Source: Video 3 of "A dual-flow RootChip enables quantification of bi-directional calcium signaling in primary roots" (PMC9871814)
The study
The authors grow Arabidopsis thaliana roots in a microfluidic channel with inlets at both ends, so that a solution can be delivered first to the root tip or first to the differentiation zone, on one or both sides. They film calcium while applying salt (NaCl) or polyethylene glycol.

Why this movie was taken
It is the example of salt on both sides from the tip end. A 9-day-old root expressing the calcium sensor G-CaMP3 (green, brighter when cytosolic calcium rises) receives 100 mM NaCl through inlets C and D, at 20 µl/min. Single-panel epifluorescence view, 5x lens; the tapered end at right is presumably the tip. The printed clock runs from 0 to 2 min 58.7 s; the file has 95 frames, so about 1.9 s apart if evenly spaced. The printed scale bar is 200 µm (the caption says 290 µm). File number and caption agree, but no treatment label is visible in the two frames checked.

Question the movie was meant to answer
Does green calcium signal change in the root during salt treatment from the tip end, and if so where, when and in what direction?

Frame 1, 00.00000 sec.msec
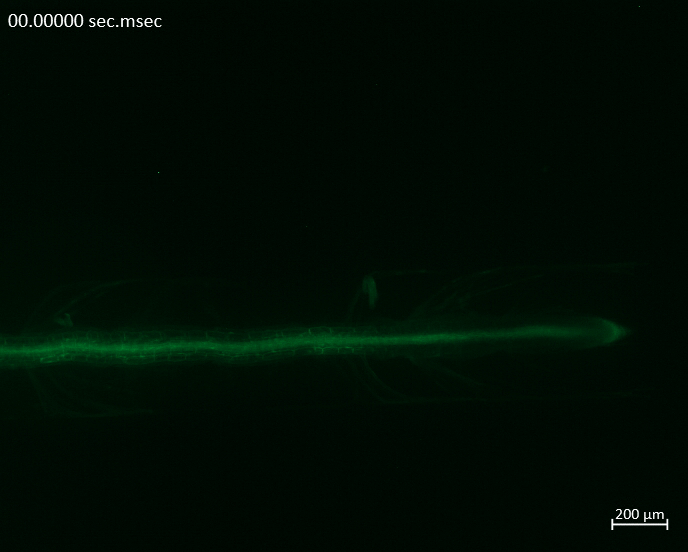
This Arabidopsis root is at what looks like a resting calcium level, with no local flare or wavefront along its length, although one frame cannot set a baseline or show whether salt has arrived. From the tapered tip, the root cap and meristem lead back through a short elongation zone into differentiated tissue, where epidermal cells have grown hairs that curve out toward the channel walls.

Plant cells keep cytosolic calcium near 100 nM by pumping it into the vacuole and wall space. In other work, NaCl opens calcium-permeable channels within seconds, and local salt can launch a wave through cortex and endodermis at roughly 400 µm/s. Here 100 mM NaCl is due at the tip first, along both flanks, so the test is whether calcium rises there and spreads shootward. Because the solution also sweeps along the root, a moving front could reflect salt delivery as well as cell-to-cell signalling.

G-CaMP3 is brightest in the central stele and at the tip, while outer mature cells show only thin outlines, as expected when a large vacuole presses the cytoplasm against the wall. The bright stele probably reflects dense cytoplasm, sensor expression and tissue thickness as much as calcium, since this single-intensity sensor cannot separate them.

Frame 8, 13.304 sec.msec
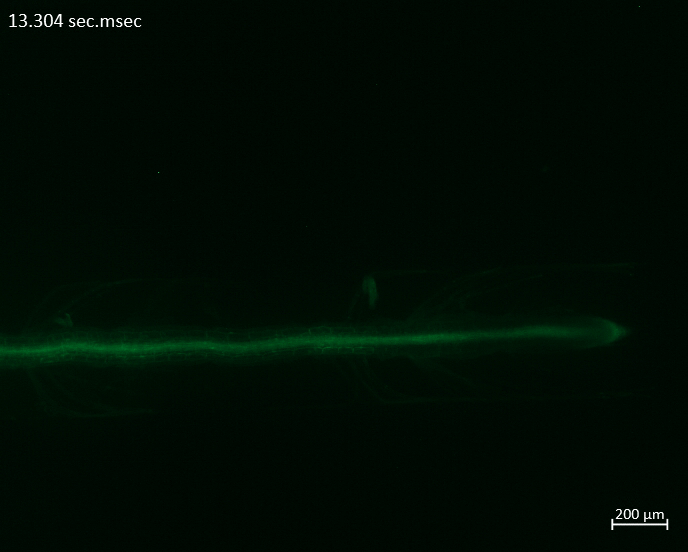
The root has not yet mounted a visible calcium response to salt: over 13 s no cell file flares and no front leaves the tip, where G-CaMP3 falls by only a few per cent. Either salt has not reached the tip at an effective concentration, or its cells have not responded detectably.

What does change is a gradual loss of signal from the mature zone. From about 1 mm behind the tip shootward, outer cells lose roughly 15 to 20% and the central band over the stele some 10 to 15%, while the elongation zone hardly dims. Bleaching or a change in illumination should have dimmed the elongation zone too, so something regional is happening. Calcium in the mature tissue may be settling after an earlier disturbance, such as handling or the start of flow, as pumps return it to the vacuole and wall space. If so, the first frame was not a true rest. A small focus change along part of the root could also contribute, so a calcium fall is unproven. Any later rise should be judged against this lower level.

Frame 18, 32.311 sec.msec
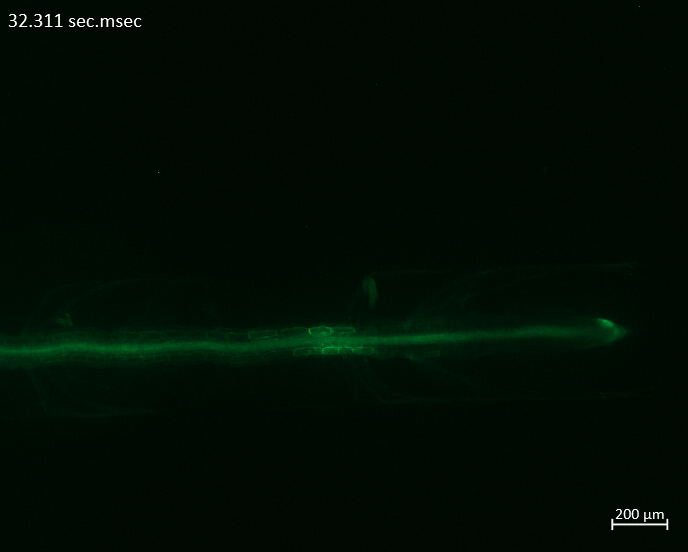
The root has begun a calcium response, in two separate places and at almost the same time, not as a wave leaving the tip. About 1 mm behind the tip, a few outer cells of the mature zone, probably epidermis or cortex, brighten from roughly 17 to 19 s on one flank and 21 s on the other. More neighbours join by 32 s, and the thin cytoplasm around each vacuole lights up as a ring. At the tip, one flank of the cap region starts to brighten at about 21 s, as a small spot that enlarges and is unmistakable by 27 s. The elongation zone between these sites shows no comparable rise.

Salt has probably now reached both sites, opening calcium-permeable channels through ionic or osmotic stress. The two onsets lie within about 4 s of each other, so the order says little about which tissue is more sensitive. A signal through unseen deeper tissue remains possible. Cells join patchily over some 13 s, unlike a rapid, smooth wave. Focus drift is unlikely to explain this, since particular cells intensify while others in the same files stay dim.

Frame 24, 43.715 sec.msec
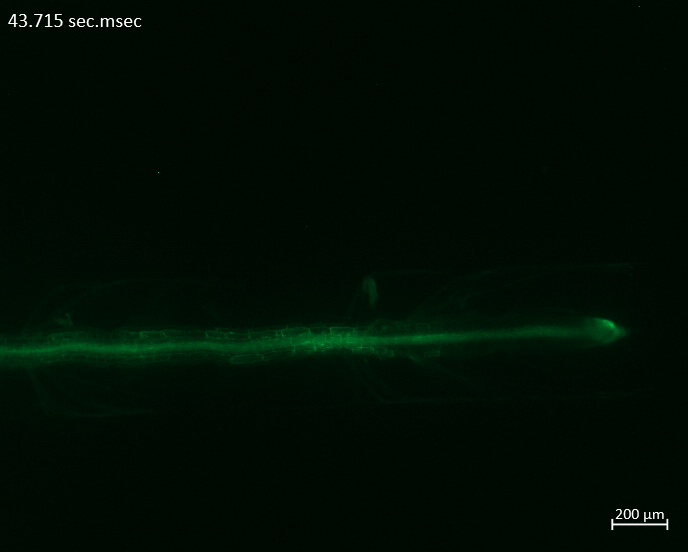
The calcium response is now spreading through the mature zone, mainly shootward, while its first responders recover. The brightest outer cells peak at about 30 to 34 s and dim clearly by 44 s, a transient that fits brief channel opening followed by pumps clearing calcium to the vacuole and wall space. Meanwhile outer cells farther shootward light up in turn. On one flank the faintest edge gains roughly 700 µm in 11 s, to about 2 mm from the tip; on the other, bright cells reach only about 1.4 mm. Outer cells 0.8 to 0.9 mm from the tip brighten as well, so recruitment also runs a short way tipward. At the original site brightening spreads across the root's width; widefield imaging cannot say whether this is inner tissue or outer cells above and below the focal plane.

Even the fastest edge, about 60 µm/s, is well below the 400 µm/s reported for salt-triggered waves, and cells join patchily, so salt penetrating each cell's surroundings at different times probably explains it at least as well as cell-to-cell relay. At the tip, signal spreads from one flank across more of the cap region, yet outer tissue of the elongation zone stays dark, so no continuous wave links the two sites.

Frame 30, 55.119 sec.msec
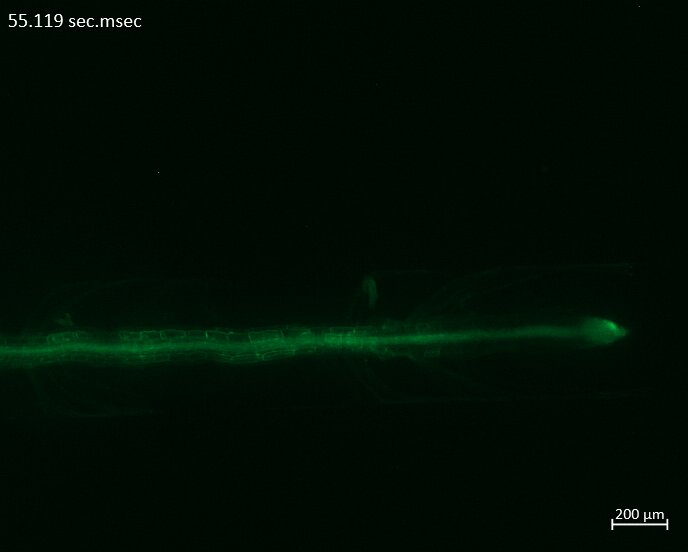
The mature zone is now recruiting outer cells over a broad stretch while calcium falls where the response began. The dense cluster about 1 mm behind the tip thins to a few outlined cells, consistent with pumps restoring low calcium. Farther shootward, both flanks show more and sharper cytoplasmic outlines, reaching about 2 mm from the tip. Some of these cells were already faintly lit at 44 s, so this is partly filling in behind the edge, and its speed is hard to measure.

A few outer cells just tipward of the original site are also outlined, one of them newly. Staggered recruitment on both sides probably reflects differences in salt exposure or cell sensitivity, though local relay remains possible.

At the tip, signal becomes more even across the cap region. Most outer tissue of the elongation zone remains dark. In the mature zone the central band over the stele also changes in sequence: it dims slightly at 1 to 1.1 mm while rising by about a fifth at 1.2 to 1.4 mm. It may be responding cells above and below the stele, or inner tissue; this view cannot tell. Nothing comparable crosses the elongation zone.

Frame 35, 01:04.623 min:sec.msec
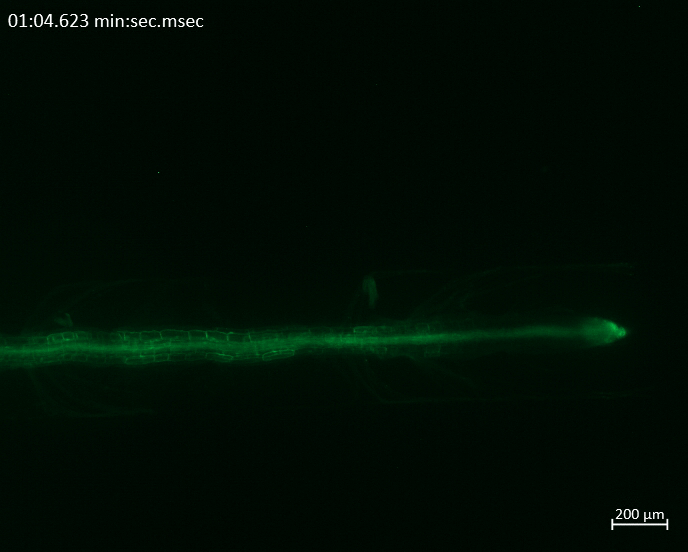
The root's calcium response is shifting within the mature zone rather than spreading far beyond it. About 1 to 1.3 mm behind the tip, outer cells on one flank lose their bright outlines, while cells between about 1.3 and 1.8 mm become more sharply outlined, on both flanks in places. This fits staggered transients, with older responders pumping calcium out as neighbours are still admitting it. Recovery is uneven: a few cells on the opposite flank at 1.2 to 1.3 mm stay bright, and one file just tipward of the original site brightens, so salt exposure or sensitivity probably differs cell by cell. The leading edge remains near 2 mm, close to the limit of view.

At the tip, signal rises at the extreme apex from about 57 s, after the flank of the cap, and two or three rounded cells there become distinct. These are probably outermost cap cells, responding late or under stronger osmotic stress. Most outer elongation-zone tissue remains dark. The central band over the stele continues to brighten farther shootward, at 1.4 to 1.8 mm, roughly where flank cells are active, so it probably includes responding cells above and below the focal plane.

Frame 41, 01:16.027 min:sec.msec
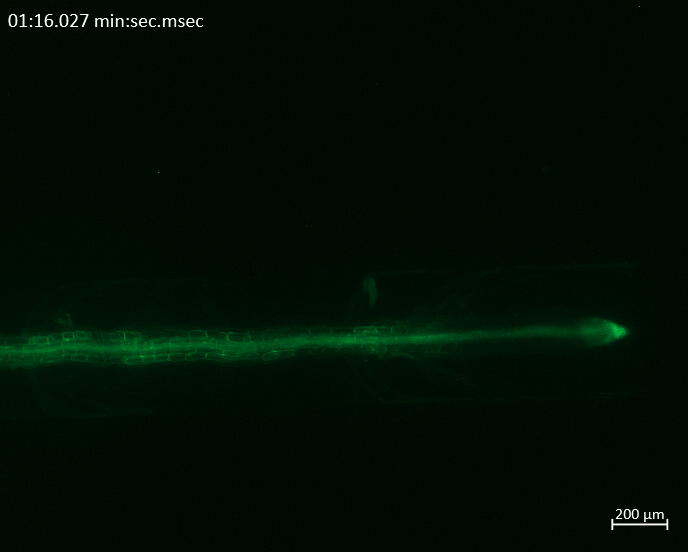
The root's mature zone is now breaking into a patchwork, as neighbouring outer cells clear calcium on different schedules. The almost continuous file of outlined cells 1.4 to 1.8 mm behind the tip on one flank thins to separate bright cells, while the opposite flank at that level brightens further. Farther shootward, additional cells light up on the first flank, extending the bright group to about 2.1 mm, only a small advance in 11 s. Outer cells just under 1 mm from the tip also become clearer on both flanks, so recruitment or reactivation continues tipward too. A single passing wave would not easily leave this pattern; local salt exposure and differing channel or pump activity probably set each cell's timing.

At the tip, G-CaMP3 signal becomes strongest at the extreme apex while the cap flanks hold roughly steady, suggesting continued calcium entry in the outermost cap cells. Tissue along the midline behind the apex, probably columella and the adjoining meristem, has also brightened, to about 150 µm from the tip, so the response is not confined to the surface. Most outer elongation-zone tissue stays dark, still separating the two sites.

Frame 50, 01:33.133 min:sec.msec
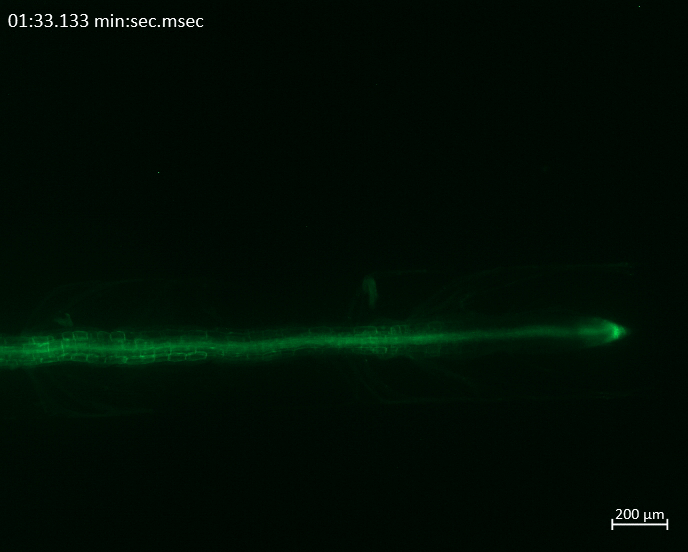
The root's active zone has moved shootward, with outer cells recovering behind it and new ones rising ahead. Between about 1.2 and 1.5 mm from the tip, most outlines have faded on both flanks as pumps presumably clear calcium, although one file at 1.5 to 1.8 mm stays lit. Farther back, cells become clearly outlined to about 2 mm on that same flank, and around 2 to 2.1 mm G-CaMP3 brightens across much of the root's width. In the central band the rise has now passed from about 1 to 2 mm in some 50 s, near 20 µm/s. That slow pace favours gradual salt exposure over a fast relay, though it cannot exclude a slow one.

Around 0.8 to 1 mm, fine outlines persist and look more diffuse, and the central band at 0.8 to 0.9 mm keeps climbing, to well over half above its pre-response level. The tissue just tipward of the first responders is therefore still rising. At the tip, signal stays high in a compact patch just behind the extreme apex, which itself is dimming, suggesting sustained calcium elevation in the inner cap. Most outer elongation-zone tissue remains dark.

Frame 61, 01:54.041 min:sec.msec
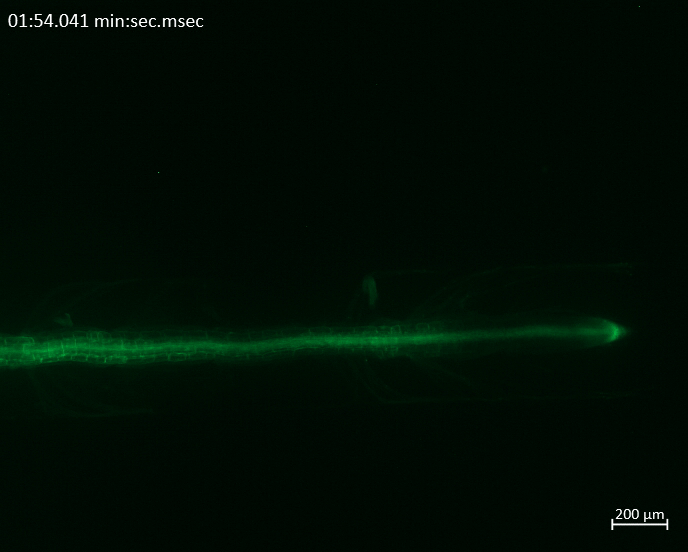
The mature zone is now recovering along its flanks nearer the tip while its oldest visible tissue is still responding. The file at 1.5 to 1.8 mm behind the tip fades progressively over 20 s, so its long elevation was a delayed recovery and not a permanent change. Farther shootward, outlines become a finer network, but G-CaMP3 has not fallen overall: beyond about 2.1 mm outer cells on both flanks brighten further, and the central band at 1.8 to 2 mm rises by about a tenth. Entry there probably still outpaces clearance.

Tipward of the first-responding region, cells 0.6 to 0.8 mm from the tip keep the faint outlines they already had, with no clear new recruitment on the flanks. The central band at 0.7 to 0.9 mm still climbs, to about 60% above its pre-response level at 0.8 to 0.9 mm. Slow rises at both ends of the zone fit cell-by-cell sensitivity or salt exposure better than one travelling signal.

At the tip, G-CaMP3 signal narrows from a compact patch to a crescent behind the apex, with a weaker midline streak behind it, as the cap begins to recover. The elongation zone remains largely dark.

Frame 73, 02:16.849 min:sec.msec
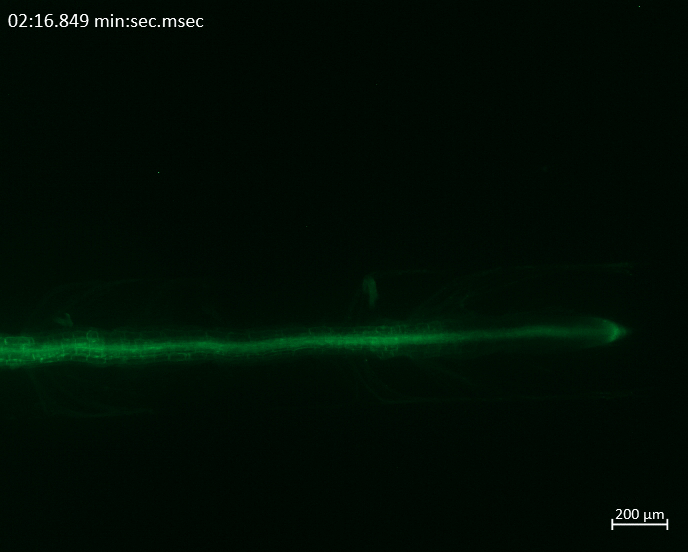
The mature zone continues its slow recovery along its flanks, with the remaining outer-cell signal now concentrated in its oldest visible tissue. Outer cells between about 1.3 and 1.9 mm from the tip lose their outlines gradually over 23 s, most clearly on the flank that had stayed lit longer, as pumps presumably outpace entry. The central band does not fall with them, so bleaching alone is a poor explanation.

Beyond about 2.1 mm, a small block of outer cells on one flank instead becomes better outlined and stays so, while a single rounded cell near 1.9 mm holds its bright rim as its neighbours fade. Such sharp differences between adjacent cells again suggest individual timing of entry and clearance, though small focus shifts may sharpen some rims.

The central band behaves differently from the flanks: at 0.7 to 0.9 mm it rises again, to about three quarters above its pre-response level at 0.8 to 0.9 mm, and beyond 1.8 mm it stays high. Calcium may be rising in inner tissue, or in outer cells lying above and below the stele. The apical crescent persists but has lost about half or more of its excess signal, consistent with recovery in the cap. Most outer elongation-zone tissue still shows no rise.

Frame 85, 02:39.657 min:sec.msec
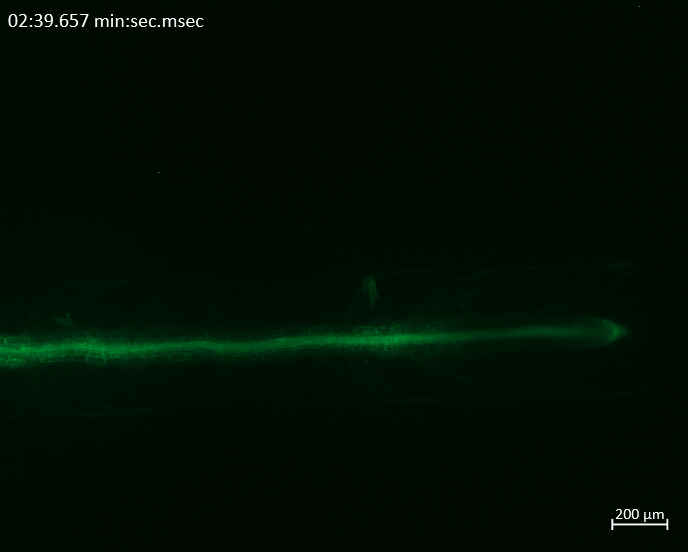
The root's outer cells continue to recover, and signal now falls slightly even on the flanks of the oldest visible tissue, which had held out longest. The block of outer cells beyond about 2.1 mm from the tip dims a little over 23 s, and the rounded cell near 1.9 mm loses most of its bright rim, as expected if pumps are beginning to outpace entry. Some cells on the opposite flank between 1.6 and 1.9 mm stay faintly outlined, so clearance remains uneven.

The centre of the root does not share this recovery. Near 0.7 to 0.9 mm the central band over the stele keeps rising, to nearly twice its pre-response level at 0.8 to 0.9 mm, and beyond 2.1 mm it also edges up. Rising signal in part of the root while the elongation zone stays constant argues against an illumination change and for a sustained calcium elevation, in inner tissue or in cells above and below it.

Near the first-responding region, a short file of outer cells about 0.9 mm from the tip becomes more clearly outlined from about 2:30. These cells had already responded and faded, so this looks like a second calcium rise under continuing salt. At the tip, the crescent weakens further, consistent with recovery in the cap. Outer elongation-zone tissue stays dark.

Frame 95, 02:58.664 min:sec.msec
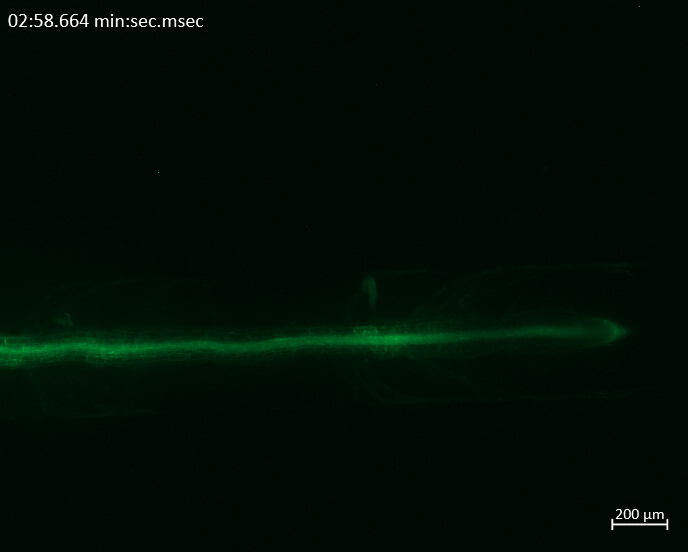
The outer mature cells are close to the end of their calcium transient, but one small group is rising again and the centre of the root stays bright. Beyond about 1.8 mm from the tip, cell outlines soften gradually over 19 s as pumps presumably keep clearing calcium, though cells at the far limit of view stay lit.

About 0.9 mm back, one or two outer cells on one flank gain bright, complete rims, as strong as at their first peak near 1:14, while tipward neighbours in the same file fade. That contrast favours a local second rise over a focus shift, perhaps from continued salt entry, but it does not spread along the flank. At the tip, the crescent dims close to its starting level.

Over the whole movie, calcium rises separately in the cap and the mature outer tissue, then drifts patchily, mainly shootward. Outer cells between 1 and 1.6 mm return nearly to their pre-response level. The central band does not: it ends about a quarter above that level at 1.2 to 1.6 mm, a third to two thirds above it beyond 1.7 mm, and nearly doubled at 0.8 to 0.9 mm, its brightest point. Whether that is inner tissue or overlying cells is unresolved. With no visible wave across the elongation zone, uneven salt exposure and cell sensitivity remain the likeliest explanation, though hidden relay is not excluded.

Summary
Root cells hold cytosolic calcium low by pumping it into the vacuole and wall space; salt is known to open calcium-permeable channels, and G-CaMP3 brightens when calcium enters. In this root, the mature zone dims by some 10 to 20% over the first 13 s. From about 17 to 21 s, outer cells about 1 mm behind the tip brighten, and one flank of the root cap starts at about 21 s. The first mature cells peak near 30 to 34 s and fade by 44 s while cells farther shootward light up, reaching about 2 mm by 55 s. From 1:04 to 1:33 the active zone becomes a patchwork that drifts mainly shootward at roughly 20 to 30 µm/s, with some recruitment tipward. In the cap, signal moves from flank to apex and inward along the midline by 1:16, narrows to a crescent by 1:54 and is nearly gone by 2:58. Outer cells at 1 to 1.6 mm recover, presumably by pumping calcium out, although one or two near 0.9 mm rise again from about 2:30. The central band over the stele does not recover: it ends a quarter to two thirds above its pre-response level over most of the mature zone, and nearly doubled at 0.8 to 0.9 mm.

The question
The movie answers partly. Calcium signal does rise, in outer mature cells from about 17 to 19 s and in the cap from about 21 s. Comparing 13 s with 43.7 s shows both sites; 1:16 and 1:54 show the active mature zone lying farther shootward, and 2:58 shows recovery in outer cells with a bright centre. The main direction is shootward within mature tissue, with limited tipward recruitment, and no visible wave runs from the tip through the elongation zone. A different root given plain medium through the same inlets, in the paper's control movie, shows no such rise, so flow alone is an unlikely cause. In other work, apical and sub-apical root calcium responses to ATP could also arise independently (PMC6943698). The frames do not show when salt arrives, so they cannot separate delivery from signalling. Distances and speeds follow the printed 200 µm bar, which gives a plausible root width near 140 µm; they would be about 45% larger with the caption's 290 µm.

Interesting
First, outer elongation-zone tissue, about 0.2 to 0.6 mm back, stays mostly dark between two responding sites. Two other salt-treated roots in the paper's movies show a similar gap, whereas a root given polyethylene glycol from the tip brightens there, so too little sensor is a weaker explanation than low early sensitivity to this salt dose. In other work, whole-root G-CaMP3 lines showed salt transients in the elongation zone only after more than 10 min (PMC7503278), longer than this movie. I am confident of the gap but not its cause; longer recording and a dye in the salt solution would help.

Second, neighbouring mature cells rise and recover at different times, and one or two near 0.9 mm respond twice. This could reflect cell identity, such as hair versus non-hair cells, or uneven salt exposure. I am confident of the patchwork and fairly confident of the second rise; confocal imaging with cell-type markers would help.

Third, the centre of the root stays bright while flank cells recover. Inner tissue may hold calcium high for longer, or overlying cells may be responding out of focus. I am confident of the signal but not its source; confocal stacks would settle it, and comparing salt with iso-osmotic sorbitol would separate ionic from osmotic causes.

